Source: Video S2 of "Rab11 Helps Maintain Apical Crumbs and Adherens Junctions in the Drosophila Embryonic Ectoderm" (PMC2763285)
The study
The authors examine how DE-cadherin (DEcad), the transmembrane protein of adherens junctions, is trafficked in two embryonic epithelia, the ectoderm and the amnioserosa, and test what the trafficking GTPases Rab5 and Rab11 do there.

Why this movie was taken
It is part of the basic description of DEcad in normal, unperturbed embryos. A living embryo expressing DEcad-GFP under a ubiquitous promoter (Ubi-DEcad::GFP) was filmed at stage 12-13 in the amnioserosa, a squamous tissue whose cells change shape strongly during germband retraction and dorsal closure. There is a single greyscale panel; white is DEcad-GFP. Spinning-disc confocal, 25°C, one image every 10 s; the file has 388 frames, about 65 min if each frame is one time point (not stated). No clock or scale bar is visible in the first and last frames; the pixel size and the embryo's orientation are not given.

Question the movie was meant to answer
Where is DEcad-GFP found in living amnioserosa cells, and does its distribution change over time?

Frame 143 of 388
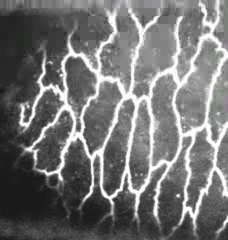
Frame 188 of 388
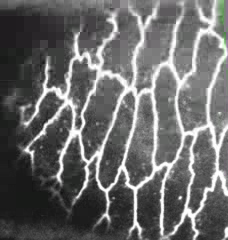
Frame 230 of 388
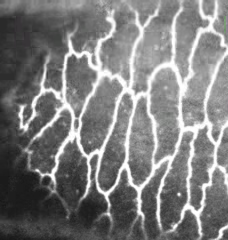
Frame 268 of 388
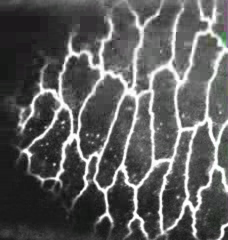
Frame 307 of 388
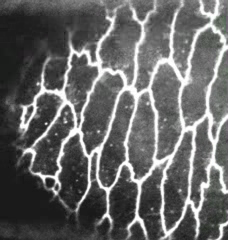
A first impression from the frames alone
A contact buckles during one contraction and keeps the folds through later re-expansions. The contact is a fairly smooth arch through the cell's first contraction, turns into a sharp zigzag by frame 188, and stays folded when the cell is large again (frames 255-268) and to the end. Area alone therefore does not set the shape. Possible explanations are lasting excess junction length, a local fall in tension, or folds held by uneven cadherin or actomyosin attachment. Endocytosis is known to help keep junctions straight, but membrane removal is not measured here.

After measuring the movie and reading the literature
A folded cell contact keeps its folds
In one living fly embryo, one of 13 measured contacts between amnioserosa cells folded into a zigzag as a cell shrank and stayed folded while the cell grew and shrank again; what holds the folds was not tested.

The cause was not tested: this file has one cadherin channel, no z data and no perturbation. What can be tested is the shape, and there the observation holds for one contact of 13 measured, in one embryo.

Amnioserosa cells repeatedly shrink and expand, crumpling and stretching their junctions (PMC6291457). Wrinkles are described as lasting minutes (PMC11175506). Here, up to frame 160, contour length follows the distance between the contact's ends (ratio 1.06-1.09). In the next shrinkage the contact becomes a zigzag (ratio 1.32 at frames 185-195). It remains folded through two of two later re-expansions (ratio at least 1.2 in every later bin). At matched cell area, ratios before and after do not overlap, and a second trace on single raw frames finds the same step.

Comparing the two shrinkages is informative. Each brought the ends 21% closer. The first, over about 60 frames, removed 19% of the contour; the second, over about 25 frames, removed about 4%. That suggests, on two events, that junction loss did not keep pace with a faster contraction, as the published model of contraction against removal would allow.

Stored slack alone does not explain what follows: the contour grows from about 33 to 41.5 px during re-expansion with folds in place, and the shape at one area minimum matches the next to 0.48 px. But the memory is imperfect. The fold softens at large area, its peak wanders, and at the end its left dip fades. A weaker version of the pattern already existed at frames 97-152, though not at the start; the contraction partly amplified it.

Most contacts do not do this. One other (25/13) holds a bend pattern, making 2 of 6 by that test, but it was deeply arched early, so it is not a clean repeat. Contact 27/16 rose and recovered. Two other contacts of the same cell did not rise in ratio, which argues against a focus or whole-cell effect. Tilt is unlikely on the measured stretch but not closed.

Held bends and low-tension excess junction remain hard to separate; streaks from the peak hint at cortical attachment only.

Fig. 2, which shows this experiment, does not show or describe the folding. Lasting ruffles are known after Rab5 inhibition; what is left as new is one unperturbed contact whose fold shape recurs across cycles. Scoring many contacts with z-stacks and myosin would settle whether this is common.

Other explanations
1. Lasting excess junction length with low tension and slow removal, no anchoring (about 33%). For: contour is 4-6 px longer at matched end-to-end distance; Rab5DN junctions ruffle and recoil slowly (PMC6291457); the folds soften at large area. Against: the contour lengthens with folds kept and the shape recurs. Tension was not measured, so this is not excluded.

2. Continuing pull by the neighbour's cortex at the peak (about 10%). For: streaks. Against: faint, intermittent, not quantified, no myosin channel.

3. Tilt or projection of a curved edge (about 6%). For: the contact is near the curving margin; z handling unknown. Against: mapping 145-155 onto 185-195 needs 0.69 compression on one axis and 1.42 stretch on another, which foreshortening alone does not give; contact width stays 4-5.5 px. A loss of earlier tilt plus real shortening is not excluded without z data.

4. Compression or segmentation artefact (about 1%). Frozen blocks lie mainly in cell interiors; sharp later frames show the folds; two traces agree.

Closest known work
Nearest: PMC6291457 (opened in passages). Same tissue and measure. Pulses crumple and stretch junctions; mean WT straightness is about 0.9-0.95; Rab5DN junctions become ruffled; removal depends on straightness; the model sets contraction rate against removal rate. Left as new: one WT contact at straightness about 0.76-0.83 through two re-expansions, with a similar fold shape returning.

PMC11175506 (opened in passages): histoblast junctions buckle lastingly over about 20 h; amnioserosa wrinkles are described as fluctuating over seconds to minutes. Here folds last about 200 frames.

PMC11234378 (opened in passages): microtubule bundles keep amnioserosa junctions smooth at stage 10-11; loss raises tortuosity. Earlier stage, no time course of one contact.

PMC4656187 (opened in passages): area pulses of 1.5-6 min; early closure fluid-like; no fold memory in the passages read.

PMC3817131 (opened in passages): DEcad redistribution along elongating contacts; no fold persistence in the passages read.

PMC8061695 (abstract only): review of partly irreversible cell shape change.

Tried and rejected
First full-resolution segmentation left no saved labels; redone in a check. Simple 'area sets the fold': rejected by area-matched ratios. Whole-cell or focus change: rejected, since 18/15 and 18/25 do not rise in ratio (1.03-1.05 late).

Results against my reading: 11 of the other 12 contacts show no comparable lasting rise, and 25/13, the exception, had a high ratio (1.39) early because it was a deep arch, so its ratio rise is not a clean repeat. 27/16 rose to about 1.2 and returned to 1.07. 18/15 and 18/25 lost turning but regained some after about frame 240 (plot), so they did not simply straighten for good. The 18/4 shape was not stable before folding (pattern correlation 0.26-0.29 at 80-120 frame lags), so long-term site memory from frame 1 is not supported. Minutes are not claimed because the time base is doubtful.

